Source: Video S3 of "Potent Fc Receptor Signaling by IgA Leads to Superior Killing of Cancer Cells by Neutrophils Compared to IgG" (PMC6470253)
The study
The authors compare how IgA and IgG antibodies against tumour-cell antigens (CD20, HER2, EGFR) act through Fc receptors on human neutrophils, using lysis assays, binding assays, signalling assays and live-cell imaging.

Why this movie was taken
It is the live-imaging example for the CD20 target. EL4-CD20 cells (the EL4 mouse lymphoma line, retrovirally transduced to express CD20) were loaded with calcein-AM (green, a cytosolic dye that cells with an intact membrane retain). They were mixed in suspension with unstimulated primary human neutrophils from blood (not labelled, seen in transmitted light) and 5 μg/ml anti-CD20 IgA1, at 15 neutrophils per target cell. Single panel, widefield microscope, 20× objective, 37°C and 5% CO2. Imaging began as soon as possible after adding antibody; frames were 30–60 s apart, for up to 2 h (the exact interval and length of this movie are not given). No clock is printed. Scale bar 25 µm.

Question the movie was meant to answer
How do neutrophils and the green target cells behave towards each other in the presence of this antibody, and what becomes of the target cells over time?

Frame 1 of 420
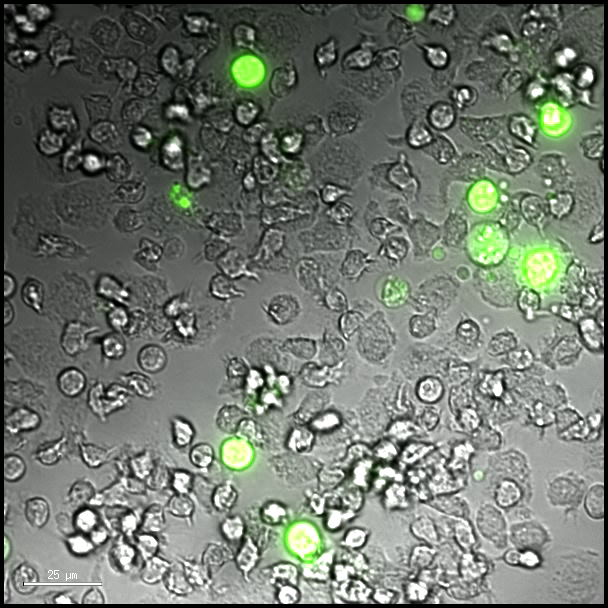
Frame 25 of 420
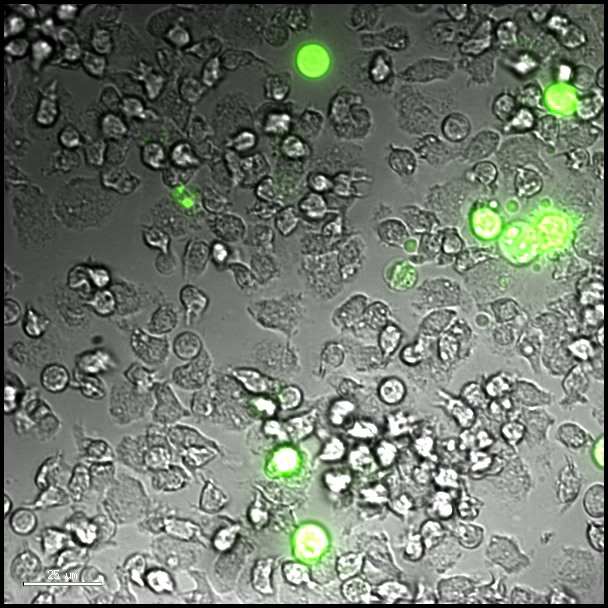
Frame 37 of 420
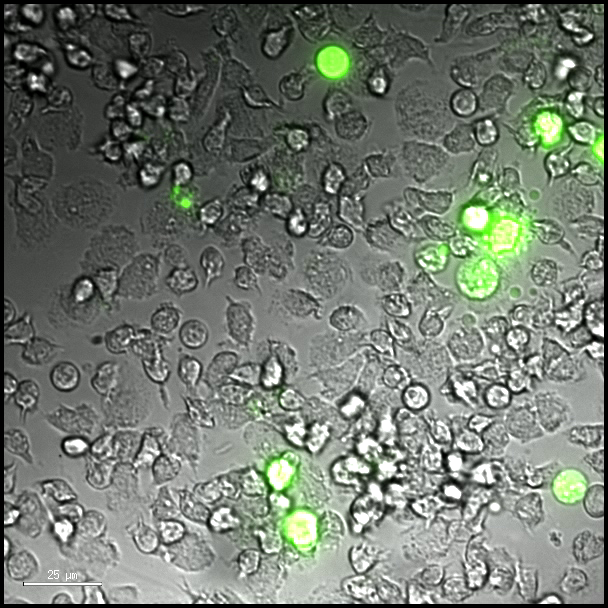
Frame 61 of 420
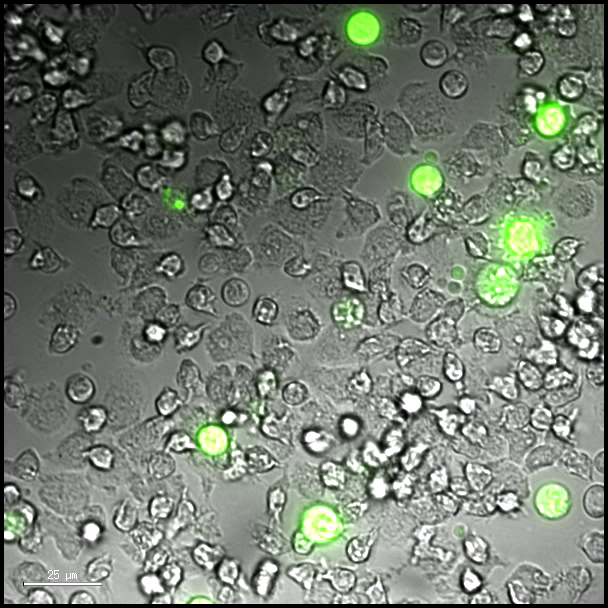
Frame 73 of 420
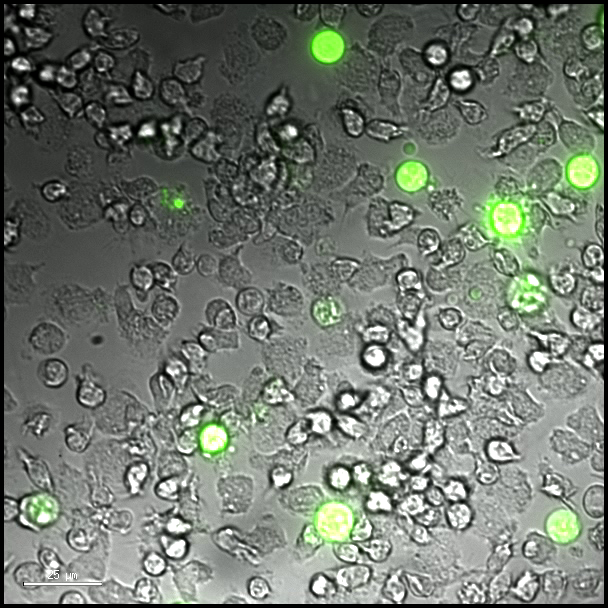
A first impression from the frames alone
Surviving targets are gathered together while remains of dead targets stay put. Seen: the four survivors start far apart and end as a loose group. Read by eye against the scale bar, top to lower-central shrinks from about 120 to about 30 µm, and top to spiky from about 110 to about 35 µm. The other pairings also shorten. The old remnant barely moves, so stage drift cannot explain this. The notes describe single moves but not the convergence. Inference: neutrophils may ferry antibody-coated targets by repeated grip and release, in effect herding them. Alternatives are slow convection acting on loosely attached round cells, target motility, or selection, since only cells that stayed in view are counted.

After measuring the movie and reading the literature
Surviving tumour cells drift together, probably by chance
Four antibody-coated tumour cells that survived among neutrophils ended up closer together, but they moved like randomly jostled objects, other targets in the same view did not join them, and two similar movies show no gathering.

Do neutrophils herd the tumour cells they fail to kill? The controls that would answer this (target-only wells, no antibody, IgG, receptor block, beads) do not exist for this EL4 experiment, so the cause is untested. What can be tested is whether the gathering is real, general and beyond chance.

It is real for four cells in one movie. The file holds 70 distinct images, each repeated six times, about 45 s apart judging by Fig. S1A. All six pairs among the four in-view survivors end closer; their mean distance falls from 95 to 39 µm with a steady stage. But two of the four were about 26 µm apart at the start, and the approach stops after image 48.

It is not general. For eight other target tracks in the same movie, only 12 of 32 distances to the survivors shortened; later arrivals near the edges are biased towards leaving, but the four present from the start also show no net approach. In two A431 suspension movies, mean pair distances hardly change (154 to 151 and 147 to 157 µm). 'Remains stay put' is only partly true: a fading target moved about 65 µm.

The motion looks like jostling. All four survivors take steps of about 5 µm with little memory, and squared displacement rises almost in proportion to time. Their steps are nearly independent. In all four, steps tend to point away from the textured, presumably neutrophil-rich side, which suits bumping rather than towing. This is a correlation from image texture, and in A431 cells the sign is weakly opposite, so I claim it for these four cells only.

Chance alone is not a comfortable explanation. Simulated walks with the same steps gather as much in about 0.1-0.6% of runs, in 0.4-1.9% after allowing for a choice of four that stay in view, and drift towards the others exceeds expectation (p = 0.009). These figures are not corrected for a pattern picked after viewing, nor for survival depending on position: killings occur where neutrophils gather and the survivors lie between aggregates (inference).

The source paper reports swarming and lysis, not target movement. The nearest known effect is bead carriage and gathering by crawling amoebae (PMC6364505); neutrophil clustering around IgA-coated tumour cells is known (PMC13605220).

Judgement: a true description of four tracks, most likely random jostling plus survivor selection. Herding is not supported, though not excluded.

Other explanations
1. Survival by position (part of the 78%): targets entering neutrophil aggregates die, the rest remain in the gap. For: survivors end between left, right and lower aggregates; 2 of 2 killings circled in Fig. S1A lie in the lower and right field. Against: too few deaths to test.

2. Active gathering by neutrophils (grip, tow, release, or shared gradient): about 9%. For: excess over random walks. Against: diffusive tracks; steps away from the textured side; other targets not gathered; no repeat; flat after image 48. In A431 the contact cosine is weakly positive (Video 5 +0.10 and +0.12, p<0.002; Video 4 +0.03, p = 0.26, and +0.07, p = 0.03), so pushing is not general and towing is possible there, but the ring may include the target's own rim and centroid error would be expected to give that sign.

3. Convection or chamber flow: about 4%. Nearly uncorrelated steps. Image correlation showed no coherent shift but its peaks are weak (0.007-0.025), so only strong flow is excluded.

4. EL4 self-motility or mutual attraction: about 7%; not excluded without target-only wells.

5. Stage drift or identity errors: about 2%. Speck fixed; weakest link is the UR cell's 17 µm step at images 18-20.

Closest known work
PMC6364505 (opened, keyword passages), nearest: crawling Dictyostelium carry 15-20 µm beads during random motion and, when the cells aggregate, gather beads into clusters, shown by bead-distance histograms at start and end. Same: motile amoeboid cells moving passive objects of similar size; same measure. Different: firm attachment, aggregation towards centres, many beads, no killing.

PMC13605220 (opened, keyword passages): human neutrophils with IgA or IgG and SKBR3 targets; IgA gives localised movement and clustering of neutrophils around tumour cells. Tracks neutrophils; the passages read do not report target movement.

PMC6470253 (source, opened): neutrophil recruitment and killing. PMC7372224 and PMC5659136 (not opened): swarming, IgA and LTB4.

Left as new: only a description of diffusive wandering of antibody-coated lymphoma cells among neutrophils in one movie. No paper on neutrophils gathering living targets turned up in checks.

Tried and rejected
First automatic linking split large bright cells into several detections; replaced by waypoint-guided shortest-path tracking with the last three UR positions corrected by hand. Whole-image correlation was weak because neutrophils move far between images. The contact-side test was negative in EL4 and weakly positive in A431, so no general rule is claimed. A search for neutrophils dragging or aggregating tumour cells found nothing relevant.

